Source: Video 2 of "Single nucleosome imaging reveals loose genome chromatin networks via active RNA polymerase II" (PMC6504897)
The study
The authors label a sparse subset of nucleosomes in living human cells, follow them one by one, and ask how local chromatin motion relates to transcription by RNA polymerase II.

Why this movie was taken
It is part of the basic description of the imaging and tracking method, in a living interphase RPE-1 cell (hTERT-immortalised human retinal pigment epithelial line) with no inhibitor. The cell stably expresses histone H2B-HaloTag, labelled with a very low dose of TMR ligand so that only a small random fraction of nucleosomes is fluorescent (grey/white dots). One nucleus is shown, under oblique illumination of a thin optical layer, after background subtraction. Left: the original movie. Right: the same movie with dots tracked by u-track software marked by red circles. The number at top left is the frame number (1 to 100), not a time; frames are 50 ms apart, about 5 s in all, under continuous illumination. No scale bar is printed.

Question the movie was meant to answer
Can individual labelled dots be detected and followed from frame to frame in a living nucleus, and how do they behave over this time?

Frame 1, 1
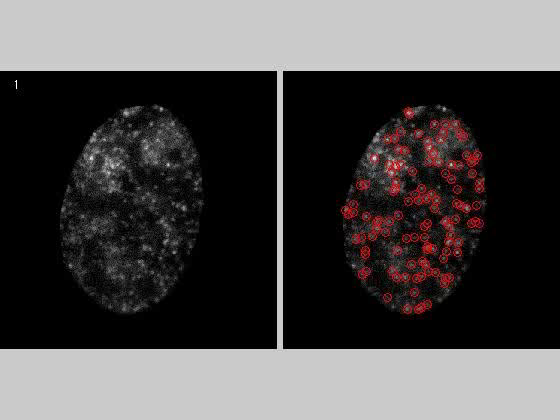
This interphase RPE-1 nucleus holds its genome as chromatin: DNA wrapped around histone octamers into nucleosomes, folded into irregular domains and partly tethered at the lamina and around nucleoli. H2B-HaloTag is built into some of those octamers, and a trace of TMR ligand covalently marks a few. Because H2B in other work stays bound far longer than 5 s, each dot should report the local movement of the chromatin fibre carrying it rather than freely diffusing histone. Thermal agitation drives that movement, while the polymer's connections, crowding and tethers restrain it. The wider study asks whether RNA polymerase II and its transcription machinery alter this restraint; this cell, without inhibitor, shows the baseline.

At the start, the nucleus is an intact oval with no condensed chromosomes, as expected in interphase. Labelled nucleosomes lie throughout the optical layer and out to the nuclear edge. They crowd into two brighter patches toward one end, probably denser chromatin or more label in focus, and are sparse in darker areas that may include nucleoli, though no nucleolar marker confirms this. Roughly a hundred dots carry tracking circles, but others do not, and the most crowded ones blur together. So many nucleosomes can be detected individually, but one frame says nothing yet about their motion.

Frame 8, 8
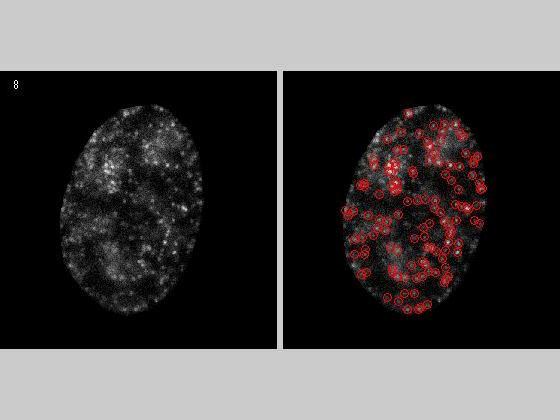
Over these 0.35 s, labelled nucleosomes behave as parts of a constrained chromatin polymer. Many recognisable dots, including those at both ends of the nucleus and the chain along one side, stay close to where they began, shifting only slightly and in no shared direction. Because dots on opposite rims and in the interior all hold their places, whole-nucleus drift contributes little; the sharp nuclear edge cannot be used for this, since everything outside it has been masked to black. In other H2B-HaloTag work, freely diffusing histone cannot be followed at 50 ms per frame (PMC13553310), which supports the earlier reading that the dots are chromatin-bound. Thermal kicks probably jostle each fibre while its neighbours and tethers pull back, though localisation error also adds to such small shifts.

Individual signals come and go: a bright nucleosome near the rim beside the denser patch drops to about half, while others gain circles. The haze of that patch stays about as bright as at the start, so these are changes in single labels rather than in the whole domain. TMR bleaching or blinking under continuous light probably explains much of this, with movement through the thin layer and detection gaps; chromatin decompaction need not be invoked.

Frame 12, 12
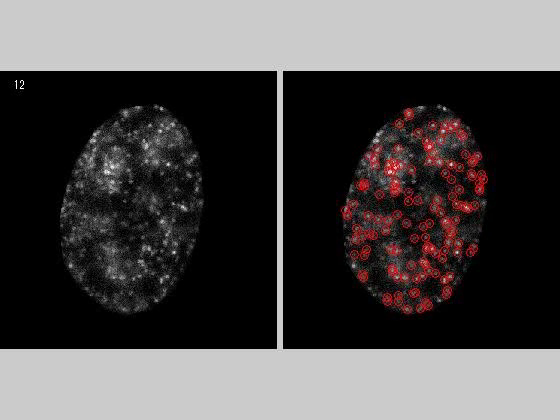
Over these 0.2 s the labelled nucleosomes keep jiggling around nearly fixed positions, as expected for chromatin that is thermally agitated but held by its own fibre and neighbours. The close pair near one flank, a bright dot farther along that side and the group at the sparse end of the nucleus can all be recognised from frame to frame, with no net travel or shared drift. These shifts are too small to tell true fibre motion from localisation error by eye.

Signals still switch unevenly: one bright nucleosome in the flank chain falls to about half, while tracking circles drop out and reappear along the rim. The whole nucleus, including the denser patch and its haze, brightens by about 5% by the end. A change shared by patch, interior and rim is more likely to come from the excitation than from the chromatin. The patch itself stays in place, giving no sign of domain reorganisation.

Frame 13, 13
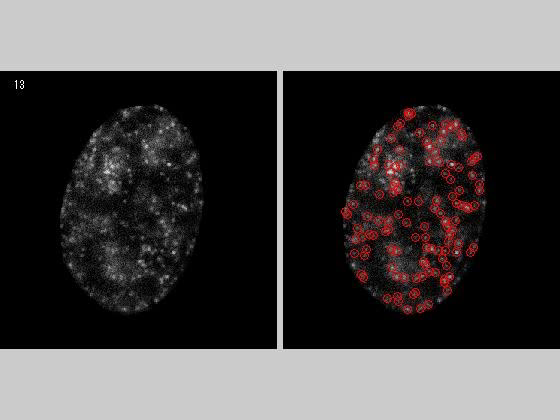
In this single 50 ms step the chromatin does not visibly rearrange. The nucleosome pair on one flank, the bright nucleosome farther along it and the group at the sparse end all keep their places. In other single-nucleosome studies, chromatin-bound histones typically move only tens of nanometres in 50 ms (about 60 nm in HeLa cells, PMC5072619), so a tethered, thermally jostled fibre should look almost stationary by eye here.

The tracked set changes more than the chromatin does. Circles thin out in the denser patch and in parts of the flank, and one or two appear near the rim, although most dots remain. The whole nucleus is about a tenth dimmer than one frame before, which alone would push some dots below detection. Several bright nucleosomes along the rim lack circles in both frames. A missing circle therefore does not show that a nucleosome left; dimmer excitation, photon noise, crowding or slight axial motion probably changes which dots are detected and linked.

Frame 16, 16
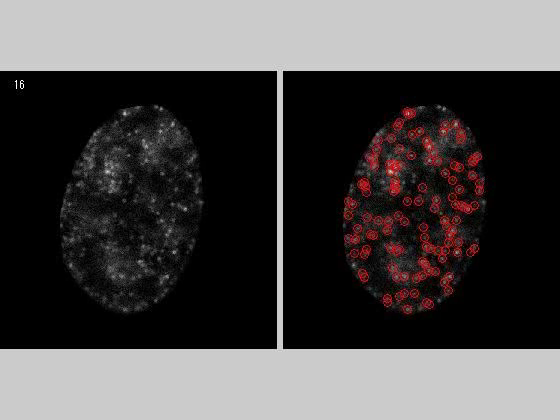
The chromatin keeps its local arrangement over these 0.15 s. The flank nucleosomes, the bright one farther along that side and the group at the sparse end all stay within small, uncoordinated shifts, as expected for fibres held by their neighbours and tethers.

The clearest change is in one isolated bright nucleosome between the denser patches and the rim. It holds its place and stays bright until the last 50 ms step, then loses nearly all its signal without first travelling. Such an abrupt loss is what a single TMR dye would give on bleaching or blinking. A small axial move out of the layer is also possible, but histone release is unlikely on this timescale. A circle remains near its position, so a dim signal may persist or u-track may be bridging the gap.

The denser patch's signal also rises and falls without the patch moving, and the wider haze dims in the last step. Both resemble earlier flicker, giving no evidence of decompaction.

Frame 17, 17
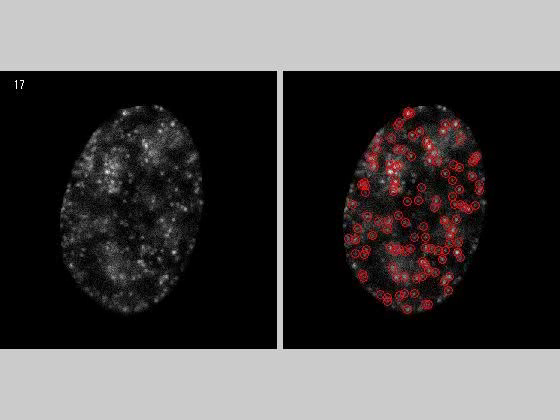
The chromatin holds its arrangement through this 50 ms step. The flank pair, the bright nucleosome farther along that side and the group at the sparse end all keep their places within the unresolved jiggle. This is what fibres held by their neighbours and tethers should do over so short a time.

Signal from the denser patches and from the whole nucleus recovers together by about 17%, including haze and dots far apart. That reversal supports reading the previous dimming as flicker: bleached TMR would not recover, and chromatin would be unlikely to compact everywhere at once without its nucleosomes shifting. In the uncropped recording of this cell (Video 1), fluorescence outside the nucleus dips and recovers by the same amount, so the excitation probably varied.

Against this rise, one interior nucleosome just inward of the flank, which was already fading, goes completely dark in place. It cannot be following the excitation, so TMR bleaching, a dark state or movement out of the layer is likelier.

Tracking again turns over faster than the chromatin does. A pair of circles at the rim beyond the bright flank nucleosome disappears although faint signal remains there, while new circles appear beside that nucleosome. Those gains and losses probably reflect detection near threshold, not nucleosome exchange.

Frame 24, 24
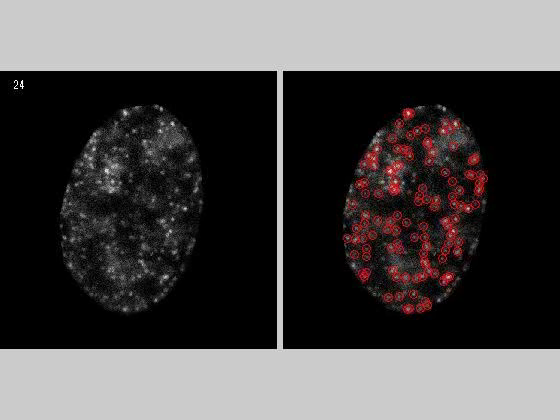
Over these 0.35 s the chromatin still behaves as a restrained network. The flank pair, the nucleosome at the rim of the denser end and the group at the sparse end keep their relative positions. A longer interval thus brings no obvious extra travel, as expected if fibres explore small confined areas, though measured tracks are needed to show confinement.

The bright nucleosome farther along the flank, used as a landmark in earlier notes, stays in place and bright until the last 50 ms step, then loses roughly a third of its signal without travelling. It remains a clear, tracked dot. A partial step is not what a single dye going dark would give: one of two labels too close to resolve may have bleached or blinked, or the fibre may have moved slightly out of focus. A bright nucleosome in the second patch fades completely, while the patch haze fluctuates in place, giving no evidence of domain reorganisation.

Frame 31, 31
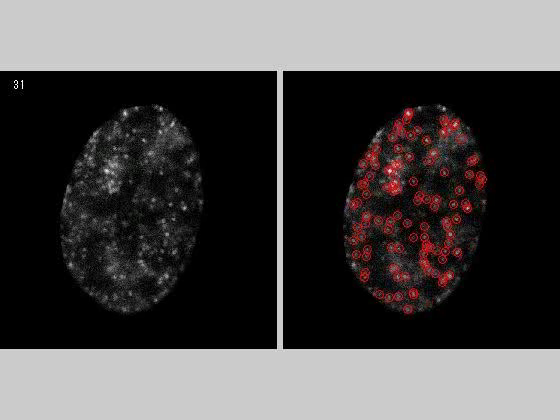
The chromatin keeps its layout over these 0.35 s while its visible sample of nucleosomes thins. The isolated nucleosome near the flank rim, the bright one at the rim of the denser end and the first dense patch all stay in place without shared drift, so the fibres still look locally restrained.

Several nucleosomes in the flank group grow fainter, and the group has fewer circles by the end. The sparse end also loses circles, including a pair beside its rim in the last 50 ms step, although faint haze remains there. Scattered losses without outward travel fit TMR bleaching or blinking and signals slipping below detection. They are poor evidence for histone release. Some overall dimming resembles the earlier reversible flicker, so later frames must show whether the loss lasts. If it does, bleaching would limit how long each fibre can be followed, even while its nucleosome stays bound.

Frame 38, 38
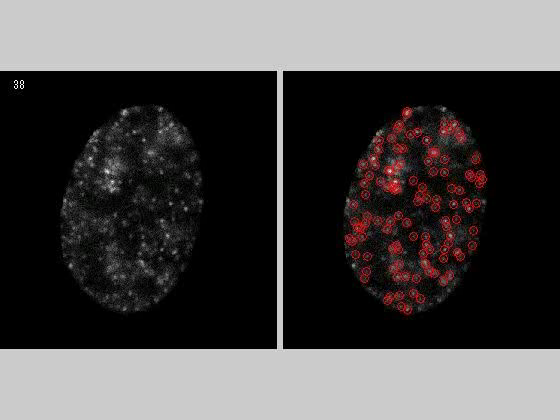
The chromatin keeps its arrangement over another 0.35 s, while its labelled nucleosomes become fainter. The isolated nucleosome near the flank rim, two others along that flank and the first dense patch all hold their places within small shifts, so these fibres still look locally held.

The flank group toward the sparse end dims further without dispersing, and the bright nucleosome at the rim of the denser end weakens late in the interval where it sits. More sharply, a steadily bright nucleosome just inward of the first dense patch loses all its signal in one 50 ms step and stays dark. That all-or-none loss without travel fits one TMR dye bleaching or entering a dark state. Frame-wide flicker adds to the more gradual dimming.

Circles, however, reappear near the rim at the sparse end and gather along the opposite flank without any visible influx of nucleosomes. Some losses I noted at the sparse end were therefore probably detection gaps, not permanent bleaching. The number of tracked dots follows detectability as well as the surviving label, so it cannot be read as histone binding or release.

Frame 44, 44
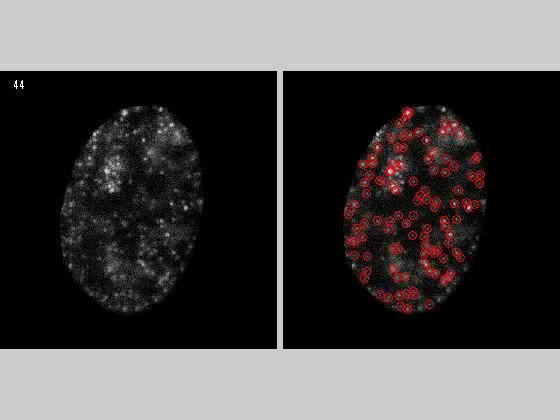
The chromatin stays locally restrained over these 0.3 s. The isolated nucleosome near the flank rim, another farther along that flank and the one at the rim of the denser end all keep their places. Just over 2 s into the movie, these fibres show no obvious net travel by eye, although only measured tracks can show how tightly they are confined.

The signal dims slightly, then rises by nearly a fifth across both dense patches, the interior and the rim in the last 50 ms step, again without the nucleosomes shifting. The one at the rim of the denser end is bright again, and it had already recovered one step before the shared rise, so its weakening in my last note was reversible and not TMR bleaching. In the uncropped recording of this cell (Video 1), fluorescence outside the nucleus rises with it, so the shared recovery is probably stronger excitation rather than chromatin compacting.

In that same step, the circles beside the flank rim toward the sparse end disappear while faint haze remains. Those dim nucleosomes probably fell below detection; blinking or bleaching is possible, but nothing shows them leaving the chromatin.

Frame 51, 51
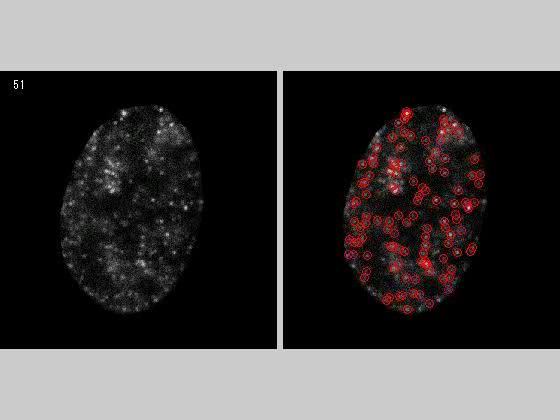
The chromatin remains locally held over these 0.35 s. The isolated nucleosome near the flank rim, the one farther along that flank and the one at the rim of the denser end all keep their places, with no shared drift.

Against this steady background, one interior site toward the sparse end brightens. It was already a clear, elongated signal; it gains roughly 40% at its peak one step before the end and then partly falls back, while tracking circles pile up around it. The elongation suggests several labelled nucleosomes lying too close to resolve. Bleaching cannot add signal, so one TMR may have recovered from a dark state, or a fibre may have carried its nucleosome axially into better focus. Neither requires newly bound histone.

The brightest nucleosome in the first dense patch weakens in place, as does the nearby flank group, and a nucleosome lying between the two patches loses all its signal over the last two steps. These losses are probably bleaching or dark states of single dyes, since the patch itself does not spread and so gives no sign of decompaction.

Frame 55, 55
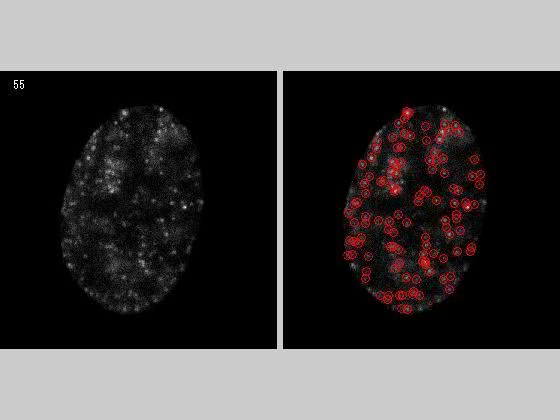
The chromatin stays locally restrained over these 0.2 s, and the changes are in which nucleosomes emit, not in where they sit. The isolated nucleosome near the flank rim and the one at the rim of the denser end hold their places without shared drift, as expected for tethered fibres.

Within the second dense patch, one bright nucleosome falls to about half over the first 0.1 s and stays there, while another at the patch's edge, a short distance away, lights up from almost nothing, mostly in the first 50 ms step, and stays lit. Such opposite changes cannot both come from a frame-wide fluctuation. Independent TMR blinking or bleaching, or small axial motion of separate fibres, is more likely, and the patch itself neither spreads nor shifts.

The interior site that brightened toward the sparse end remains tracked at a lower level than its peak, so its gain was at least partly temporary. Blinking or axial jiggling still explains it without new histone binding. A brief overall brightening one step before the end reverses and is probably flicker.

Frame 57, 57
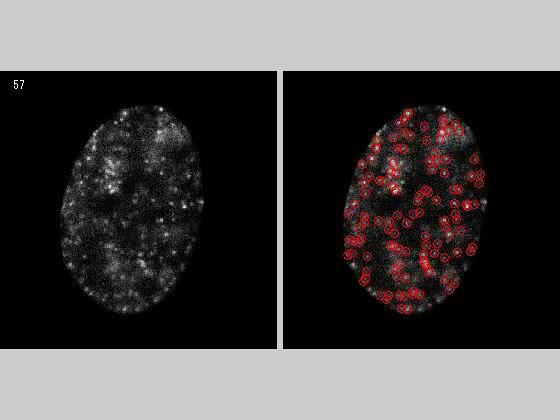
The chromatin does not visibly rearrange over these 0.1 s. The isolated nucleosome near the flank rim, the one at the rim of the denser end and both dense patches stay where they were, as expected for fibres held by their neighbours and tethers.

Signal rises by nearly a quarter in the last 50 ms step across both patches, the rim and the interior haze together, most likely another fluctuation of the excitation rather than compaction. Two nucleosomes inward of the flank, toward the sparse end, stand out again in place, but they brighten no more than their surroundings, so this does not show that their TMR recovered from a dark state.

Near the nuclear centre, one tracking circle appears in the first step and another beside it in the second, over very faint signal. Dim nucleosomes crossing the detection threshold, or noise picked up as dots, would explain this without new histone binding. Circles still crowd the interior site that brightened earlier, so overlapping labels may limit how separately its fibres can be followed.

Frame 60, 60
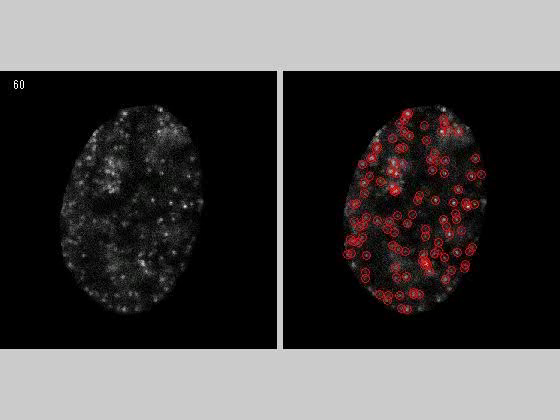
The chromatin stays locally held over these 0.15 s. The isolated nucleosome near the flank rim, its neighbour just inward, the one at the rim of the denser end and both dense patches keep their places, with no shared drift.

The crowded interior site toward the sparse end brightens at every step, by about 40% relative to the rest of the nucleus, even as the wider signal falls in the final step. Frame-wide flicker cannot explain that gain. TMR leaving a dark state, or a fibre jiggling axially into better focus, probably does. One nucleosome in the first dense patch also roughly doubles over the first 0.1 s and then partly falls back.

At the edge of the second dense patch, the nucleosome that lit up in an earlier note fades out again where it sits, about 0.4 s after it appeared. So short an on-period suits TMR, whose bright state lasts under a second on average in live cells (PMC11301680), although brief axial passage through the layer would look the same. Either way, the label's visibility changed without any sign that the histone bound and left. Circles still crowd the brightening interior site, so its individual fibres remain hard to separate.

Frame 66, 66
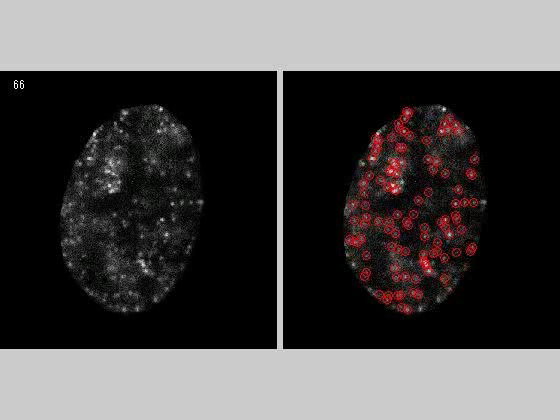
The chromatin stays locally held over these 0.3 s, but a long-lasting landmark goes dark. The isolated nucleosome near the flank rim stays bright and in place for two steps, drops to about half in the next frame and is gone in the one after, with no recovery. It shows no travel beforehand, and nearby nucleosomes do not drop with it, so TMR bleaching or a long dark state is likelier than histone release or frame-wide flicker. The half-bright frame is what a single dye switching off partway through a 50 ms exposure would give.

Nothing is left at the site itself. With the bright dot gone, two fainter nucleosomes on either side of it stand out and carry circles; both were already faintly visible beside it, so they are neighbours unmasked rather than the same nucleosome persisting.

A nucleosome near the nuclear centre also fades in place and loses its circle by the end. Along the opposite rim, by contrast, one loses its circle while still clearly visible, so a track can end without its nucleosome going dark. The first dense patch brightens in the last step along with the rest of the nucleus, without spreading or shifting, which again fits flicker rather than compaction.

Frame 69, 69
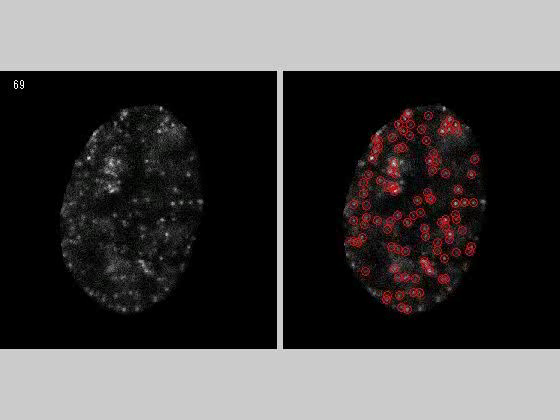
The chromatin stays locally held over these 0.15 s. A short row of labelled nucleosomes running from the interior out to one flank rim keeps its order and spacing, so neighbouring fibres show no relative displacement visible by eye, as expected for a connected, tethered polymer. The outermost nucleosome in that row remains visible without a circle, again showing that detectability and tracking do not coincide.

The first dense patch dims step by step without spreading or shifting, reversing the brightening in my last note. That supports flicker rather than compaction there, although some TMR bleaching may add to the decline. The crowded interior site toward the sparse end also weakens in the last step and carries fewer circles, while its elongated shape stays in place.

Near the nuclear centre, circles gather over very faint signal midway through and persist to the end. They probably mark dim nucleosomes crossing the detection threshold, or noise, and do not show new histone binding.

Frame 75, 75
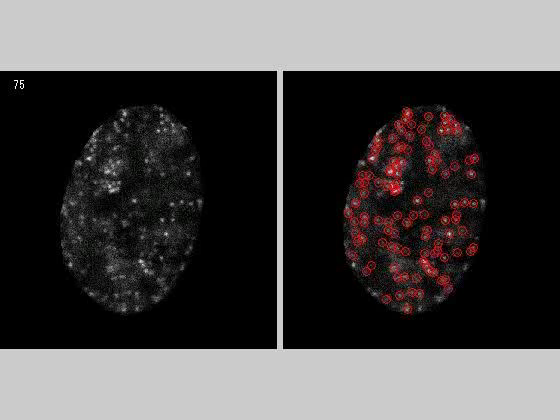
The chromatin stays locally held over these 0.3 s. The row of labelled nucleosomes reaching one flank rim keeps its order and spacing, and its outermost member remains visible without a circle. Just beside the row, toward the denser end, a steadily bright nucleosome loses all its signal in essentially one 50 ms step and stays dark, while the row's own members keep theirs. One TMR dye bleaching or entering a dark state explains so local and complete a loss better than a shift of the fibre network.

Near the nuclear centre, a nucleosome that was faint but already tracked roughly doubles in brightness in the last 50 ms step. Because its track precedes the gain, TMR recovery or slight axial motion into focus explains it better than newly bound histone, though one frame cannot exclude noise. The neighbouring circles that had gathered over very faint signal thin out midway, supporting threshold detections or noise there.

The first dense patch brightens in the first step and falls back in the next, as does the rest of the nucleus, and ends close to where it began the interval, without spreading. That is flicker on top of a patch that remains dimmer than at the start of the movie, so some bleaching is still likely, with no evidence of chromatin compaction.

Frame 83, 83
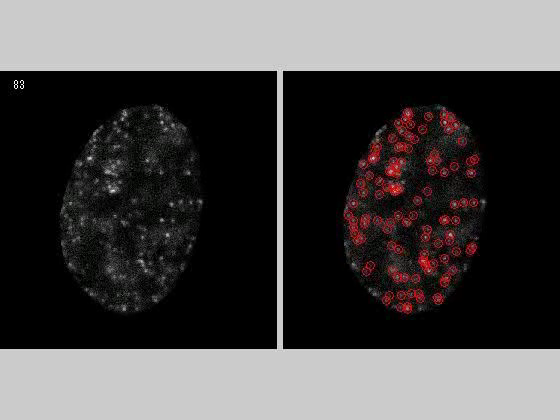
The chromatin stays locally held over these 0.4 s. The row of labelled nucleosomes reaching one flank rim keeps its order and spacing, and its outermost member remains visible but uncircled. The bright interior nucleosome between that row and the sparse end shifts only slightly, as expected for a fibre jostled thermally but restrained by its connections.

The nucleosome near the nuclear centre stays bright for several steps, so the gain in my last note was not single-frame noise. It then fades over the next two steps to its earlier level at nearly the same site, keeping its circle. That rise and fall fits slight axial motion through focus or TMR fluctuating in emission, without histone binding and release.

Midway, a bright nucleosome in the second dense patch loses all its signal in a single 50 ms step without moving first, as one dye bleaching or entering a dark state would. A nucleosome at the sparse-end rim gains a circle late, although signal was already present there, so detection changed rather than binding. The dense patches lose some haze without shifting, within the flicker seen before.

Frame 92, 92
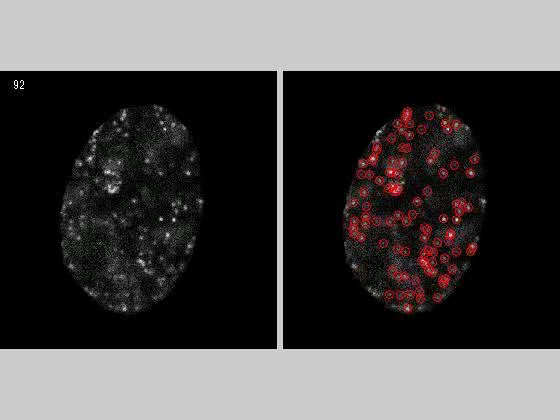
The chromatin as a whole stays locally held over these 0.45 s, but one labelled neighbourhood changes its pattern. The row reaching the flank rim keeps its order for the first 0.15 s. In the next 50 ms step the member just inside the outermost one vanishes and two spots come up beside the inner members, leaving a small cluster that persists. The fixed spacing I stressed earlier therefore no longer holds.

One new spot appears within that step or the next, almost exactly where the isolated nucleosome went dark about 1.2 s earlier. Its TMR has probably returned from a dark state, so that loss need not have been bleaching. The other builds up more gradually over about 0.2 s, which suits a nucleosome drifting axially into focus. If instead the vanished member had jumped to the first new spot, it would have crossed about 3% of the nuclear length in 50 ms, roughly ten times the usual step, while the outermost nucleosome and the inner two stayed put. Still, three changes so close together in one step would be a rare coincidence for independent dyes, so a small tilt or axial shift of a shared fibre segment remains possible.

Just toward the sparse end, one already tracked nucleosome about doubles in brightness within the first 0.1 s, beside a steady neighbour. Dye recovery or axial motion into focus explains this without new histone binding. A pair of circles near the opposite rim at the sparse end is lost by the end, probably through fading below detection.

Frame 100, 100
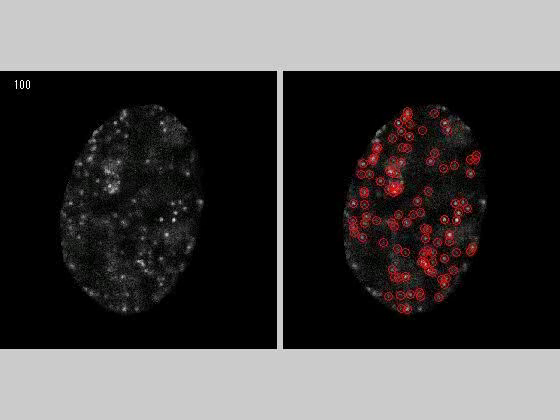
The chromatin stays locally held over these last 0.4 s. The nucleosome that lit up inward of the flank and its steady bright neighbour keep their places. In the small cluster beside them, one member brightens by more than half in the first step, its overlapping circles separate slightly into distinct dots, and the outermost rim nucleosome stays fixed and uncircled. Because the altered cluster persists without drifting, the change I described there looks more like labels coming into view than a fibre segment continuing to move, though the small shifts could include real fibre motion.

At the rim of the denser end on that side, one circle becomes a close group although the signal stays faint, so threshold detection is likelier than new histone binding. The bright arc in the first dense patch dims slightly in place, which flicker or TMR bleaching could explain.

Over about 5 s, many chromatin-bound nucleosomes could be followed while dye fluctuations, focus and crowding broke or confused some tracks. Measured on isolated dots in the uncropped recording of this cell (Video 1), the typical displacement grows only about twofold from 50 ms to 2 s, to roughly 0.6% of the nuclear length. Localisation error alone would not grow at all and free diffusion would grow more than sixfold, so the fibres do move, but under restraint. Comparison with inhibitor-treated cells is needed to reveal any effect of RNA polymerase II.

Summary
In this interphase nucleus, sparse TMR-labelled H2B-HaloTag reports the position of nucleosomes built into chromatin. Thermal agitation should jostle each fibre, while its connections, crowding and tethers hold it back. Over about 5 s the labelled nucleosomes showed only small, uncoordinated shifts, with almost no shared drift. Emission changed much more than position. Single nucleosomes lost all or nearly all their signal within one or two 50 ms steps, for example near 0.75, 1.65, 3.1 and 3.9 s, as expected from one dye bleaching or blinking; another lost only about a third near 1.15 s. Others brightened in place, including a crowded interior site near 2.5 and again near 3 s. At about 4.3 s one member of a row near the rim vanished and two spots came up beside it, one almost exactly where a nucleosome had gone dark 1.2 s earlier. Dye recovery probably explains that spot, though a small shift of a shared fibre segment is not excluded. Brief brightening and dimming of the whole nucleus followed the excitation, since fluorescence outside the nucleus in the uncropped recording (Video 1) varied with it. The nucleus ends about a quarter dimmer and both dense patches lose more than that, as net TMR bleaching would give, with no sign of chromatin decompacting or histone leaving.

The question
Yes for many dots, but not for all. Individual nucleosomes can be detected and followed: the rim nucleosomes at the denser end recur in frames 1, 17, 51, 66 and 100, roughly a hundred circles are present throughout, and tracked interior dots persist over shorter stretches. Their typical displacement, measured on isolated dots in Video 1 of the same cell, about doubles from 50 ms to 2 s and reaches roughly 0.6% of the nuclear length. Localisation error alone would stay flat and free diffusion would grow more than sixfold, so the motion is real and restrained. Abrupt complete losses support single-dye signals for some dots; of 20 such sites checked, only one regained its signal before the end. Tracking is incomplete: visible rim nucleosomes lack circles, circles sit on very faint signal, and crowded sites have overlapping circles (51–66). Without an inhibitor, this movie alone says nothing about RNA polymerase II. In one cell of each kind, the same measurement gives larger displacements after α-amanitin (Video 3) and smaller ones at the nuclear surface (Video 4), so it is sensitive enough for that comparison.

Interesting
1. Nucleosomes near the rim of this nucleus last longer and move less than interior ones: about 63% against 42% of those tracked at the start survive to mid-movie, and their displacement at 2 s is about a fifth smaller, although at 50 ms it is similar. Lamina tethering could do this, and lower nucleosome mobility at the periphery is known from HeLa cells (PMC5072619). Confidence is moderate for one cell. A lamin marker, lamina disruption and more cells would test it.

2. A dark nucleosome's site lit up again after about 1.2 s, within a small fraction of its usual neighbour spacing. TMR switches reversibly between bright and dark states in live cells (PMC11301680), so some lost tracks may be the same nucleosome resting dark, although a second label arriving in focus is possible. Confidence is low from one case. Fixed cells would show how often dye switching alone makes signals return to their sites.

3. In the row near the rim, order held from about 3.2 to 4.25 s, then one loss and two gains fell within a few frames of each other. Independent dyes would rarely coincide so closely, so a shared fibre segment may have tilted through the thin layer. Confidence is low. Two-colour labelling, three-dimensional tracking and distance-dependent displacement correlation could separate shared motion from dye switching.

